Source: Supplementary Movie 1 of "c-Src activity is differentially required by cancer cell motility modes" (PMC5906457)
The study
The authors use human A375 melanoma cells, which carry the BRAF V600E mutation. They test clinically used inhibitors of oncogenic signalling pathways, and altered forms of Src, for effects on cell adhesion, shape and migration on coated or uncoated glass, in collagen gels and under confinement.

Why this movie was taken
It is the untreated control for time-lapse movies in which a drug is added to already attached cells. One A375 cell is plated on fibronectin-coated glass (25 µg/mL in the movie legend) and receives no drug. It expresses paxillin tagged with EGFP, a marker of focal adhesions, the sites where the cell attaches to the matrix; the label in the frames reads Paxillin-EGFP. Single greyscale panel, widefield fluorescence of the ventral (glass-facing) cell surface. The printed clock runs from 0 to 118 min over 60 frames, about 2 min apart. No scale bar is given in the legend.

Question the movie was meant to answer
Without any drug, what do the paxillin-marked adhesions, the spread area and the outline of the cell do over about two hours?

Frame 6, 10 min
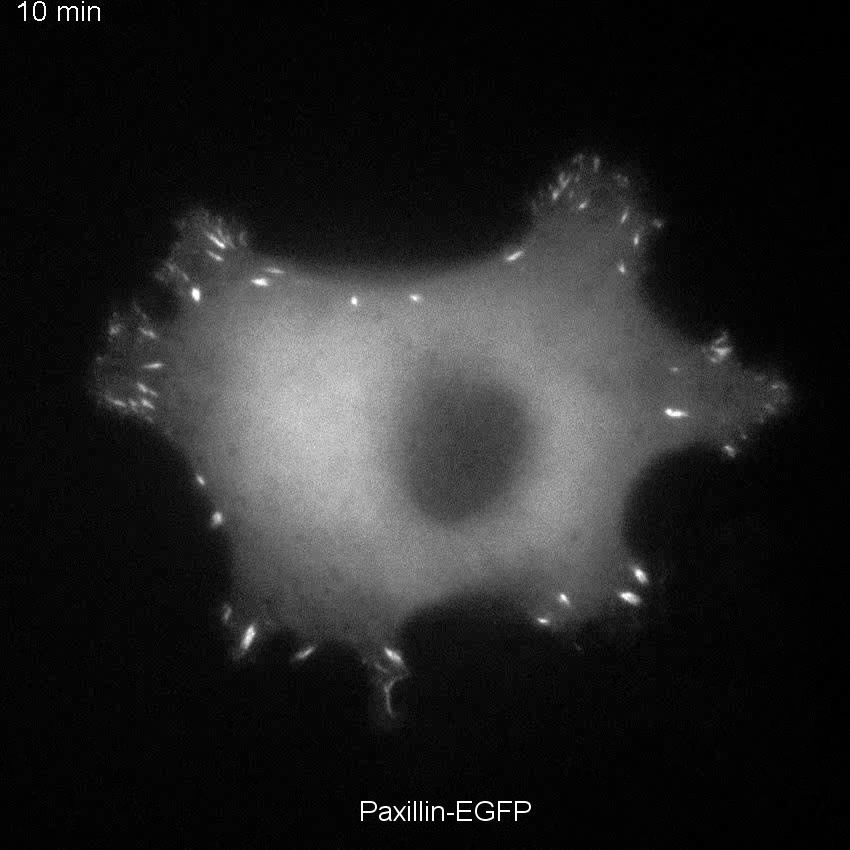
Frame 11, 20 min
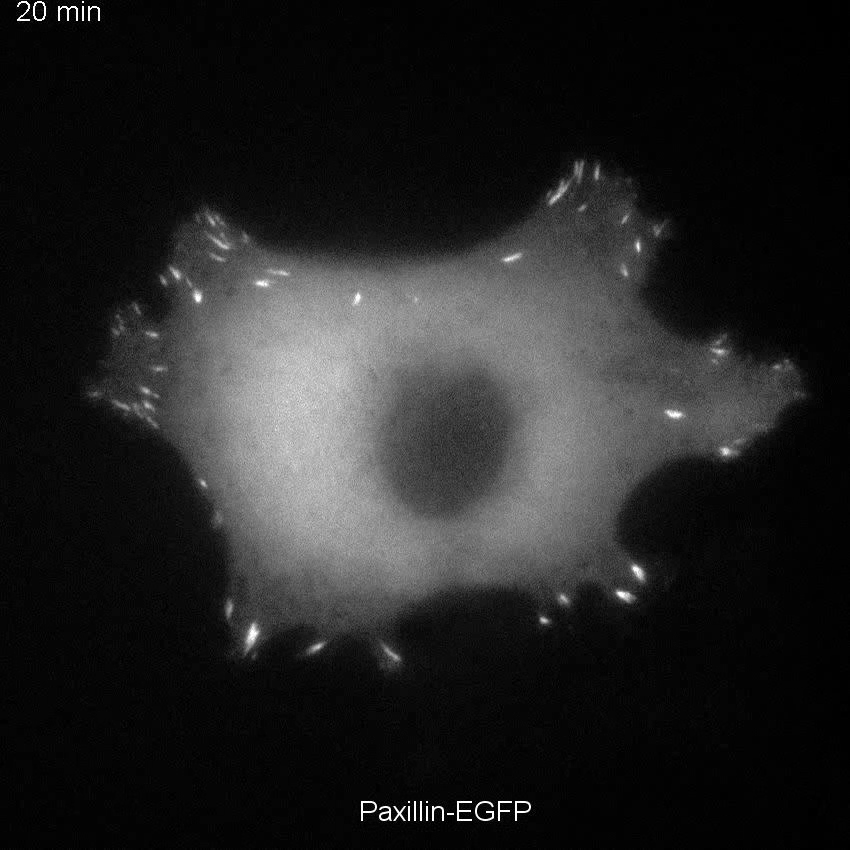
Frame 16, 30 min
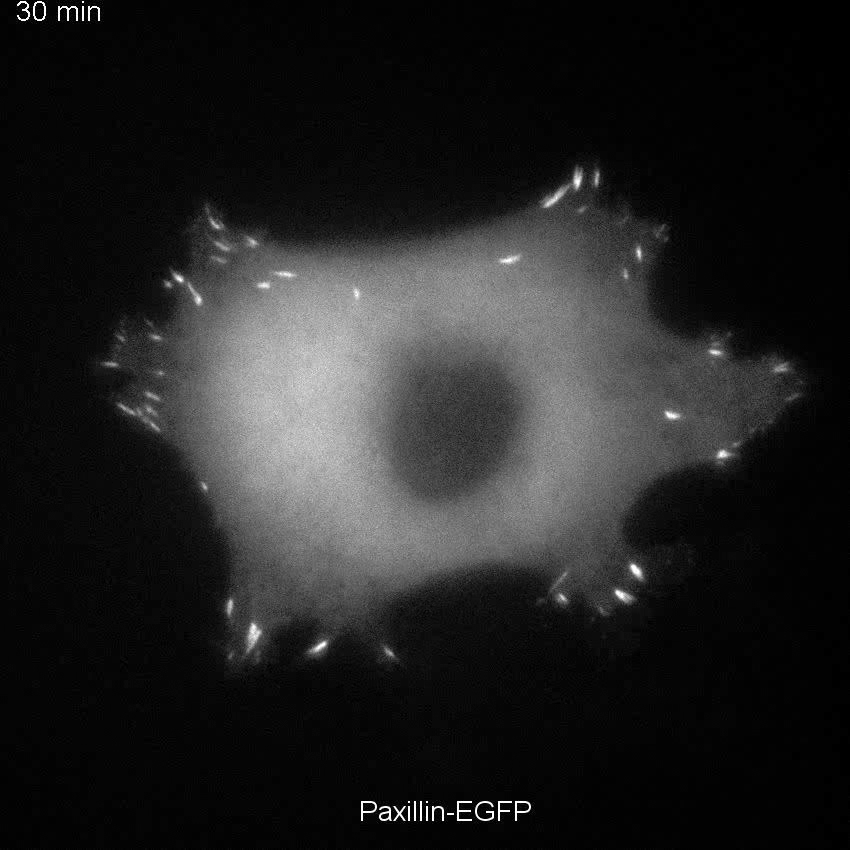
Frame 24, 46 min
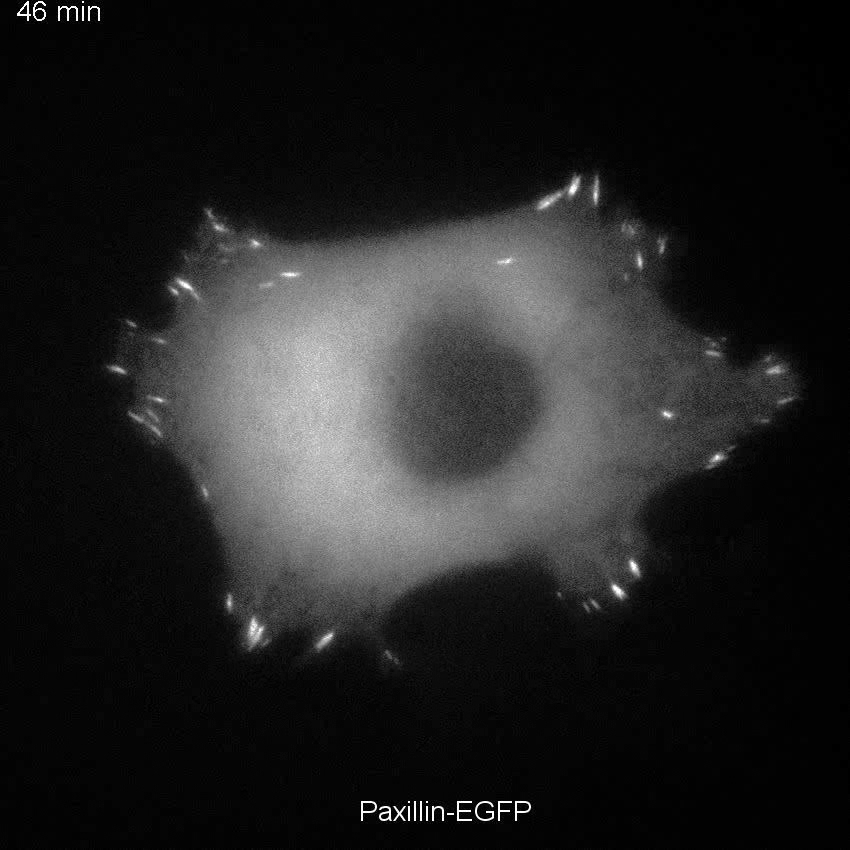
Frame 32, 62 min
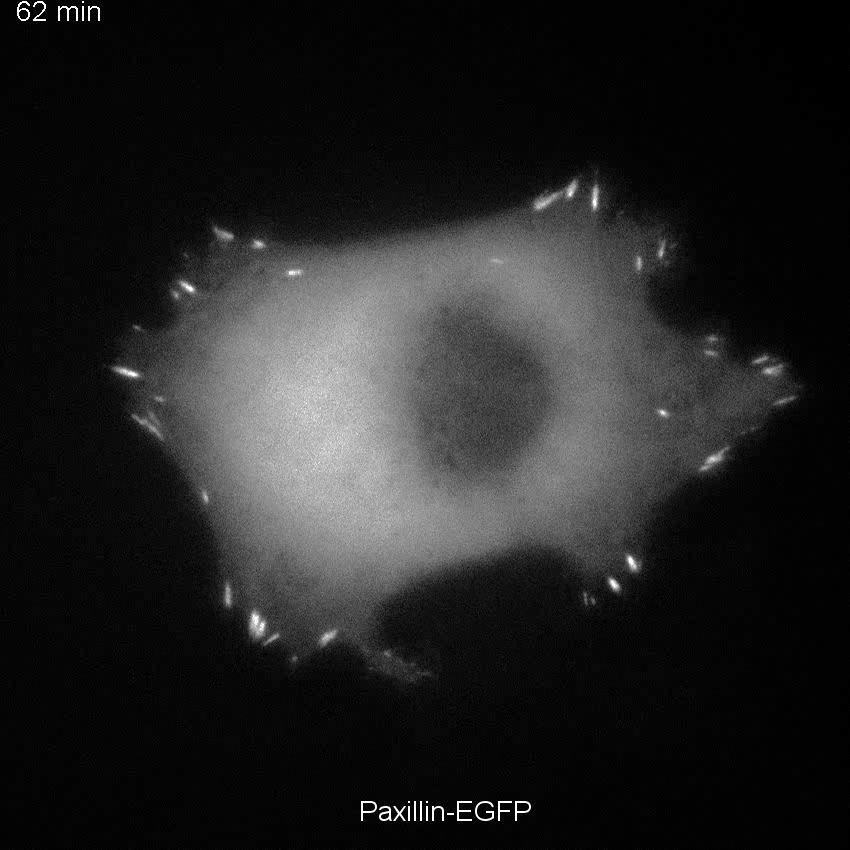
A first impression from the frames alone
Surviving adhesions creep slowly toward the cell centre from several sides, while the lobe tips do not retract to match. Seen: long-lived paxillin streaks at the upper lobe and both lower corners end clearly further inward. The streak on the right-hand lobe's lower flank also moves inward, yet the right-hand tip stays further out than at the start. Because the displacement converges from different sides, stage drift does not explain it. Established: adhesions can slide when the integrin-ligand or integrin-actin clutch slips, and can also treadmill by adding components at the inner end and losing them at the outer end. Inference: untreated A375 adhesions may slip or be rebuilt continuously without net retraction, so adhesion sliding alone should not be read as a drug effect.

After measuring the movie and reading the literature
Adhesions creep inward in one untreated melanoma cell
In one drug-free melanoma cell that hardly moves, the spots holding it to the glass drift slowly toward the cell middle from every side, and about two thirds of them move further than the nearby cell edge does.

What this movie cannot test comes first: with paxillin alone, and no bleaching, fiducials, fibronectin label, actin or myosin signal, the mechanism of adhesion movement is open. There is also only one untreated cell.

Within that cell the movement is clear. Of 51 paxillin streaks followed for at least 30 min, 50 moved toward the centre, at a median 0.21 px/min, and all six parts of the perimeter converged. Motion ran along the long axis of the streaks, kymographs are unbroken, and long-lived streaks travelled 13-48 px in small steps. The same tracker showed no inward preference on static noisy frames or under artificial drift, reversed on the reversed movie, and kept 49 of 50 inward after drift correction. The creep slowed over the two hours, from 0.25 to 0.14 px/min.

The claim that the edge does not retract to match is true for most streaks, not all. Measured beside each streak, 27-29 of 40 moved more than 5 px further than the edge, while 11-13 of 40 were matched by it. The upper, upper-left and lower-right lobes drew in by 16-25 px; the lower-left and left edges ended close to where they began. The right lobe gained ground only before frame 6 and then held. Spread area fell about 5%.

The likely cause is the familiar inward pull of contractile actin on mature adhesions, which yield by slipping, by rebuilding at the inner end, or both. Three corner streaks moved as wholes; several tip and flank streaks grew inward instead, and the two ends did not fluctuate together consistently. A fixed untreated cell in the paper shows peripheral actin bundles and phospho-myosin, compatible with this but not a test.

Other movies do not give a clean repeat. In dasatinib 35 of 36 streaks moved in, but the cell was collapsing; with extra c-Src or active Src the bias was weak, 69 of 90 and 74 of 116. Different markers and microscopes prevent any claim about Src.

The paper uses the movie only as a de-adhesion control, and the passages and figures I opened do not report adhesion position. Sliding in stationary cells is stated as known, and inward sliding has been measured in other cells and tied to contractility. What remains new is one melanoma cell and its numbers. The practical caution holds for this cell: inward adhesion movement occurs without drug. It does not weaken the paper's dasatinib result, a loss of about three quarters of spread area.

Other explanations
1. Stage drift, focus or tracker bias. For: common shift up to (2.5, 6.6 px). Against: opposite vectors by sector; nulls; 49 of 50 after correction. Probability 0.02.
2. Unrelated adhesions forming further in and being linked. For: some streaks split or merge at the upper left and upper lobe; two hand-picked tracks had single jumps of 7 and 10 px. Against: continuous bands, median steps 0.6-1.2 px. As main cause 0.03.
3. Passive follow-through of edge retraction. For: 11-13 of 40 streaks matched; three lobes drew in 16-25 px. Against: 27-29 of 40 outran the edge, and 14-17 of 40 had an edge that stayed or moved outward. As the whole explanation 0.1; a contributor locally.
4. Fibronectin coat dragged along. For: cannot be seen here. Against: unequal neighbour speeds, weak evidence. Not excluded; it would be one form of the main explanation.
5. Relaxation after handling or light. For: slowing from 0.25 to 0.14 px/min and 5% area loss. Against: no detachment. As main cause 0.05.

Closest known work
Nearest: PMC6639384 (opened as passages) states that focal adhesions show a sliding type of movement both in migrating and in stationary cells, citing Smilenov 1999 ('Focal adhesion motility revealed in stationary fibroblasts') and Zamir 2000. Same: inward-type sliding without migration. Differs: not A375. The cited originals were not opened. What is left as new: only this cell line and the streak-versus-edge numbers.
PMC8007706 (opened as passages): retrograde sliding of beta3-integrin adhesions in NIH-3T3, 0.21 um/min wild type, 0.42 um/min mutant. Same direction; differs in cell, marker, method and about tenfold speed against my inferred scale.
PMC11217342 (opened as passages): centripetal sliding after optogenetic KANK1 activation, through GEF-H1/ROCK contractility. Differs: induced and followed by disassembly.
PMC3136503 (opened as passages): automated adhesion tracking in 3T3; sliding named as a future measure.
No paper on sliding in untreated A375 cells appeared in ten searches of titles and abstracts.

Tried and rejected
Drift, tracker bias and static-frame nulls rejected as causes. Edge retraction as the whole cause rejected for 27-29 of 40 streaks but not for 11-13 of 40. A claim that the right lobe advances during frames 6-60 was dropped: it only holds. A Src effect was not claimed. Dasatinib movie rejected as a repeat because the cell retracts. Drug-treated stills too sparse to track. Inner/outer-end comparison did not decide slip against treadmilling.

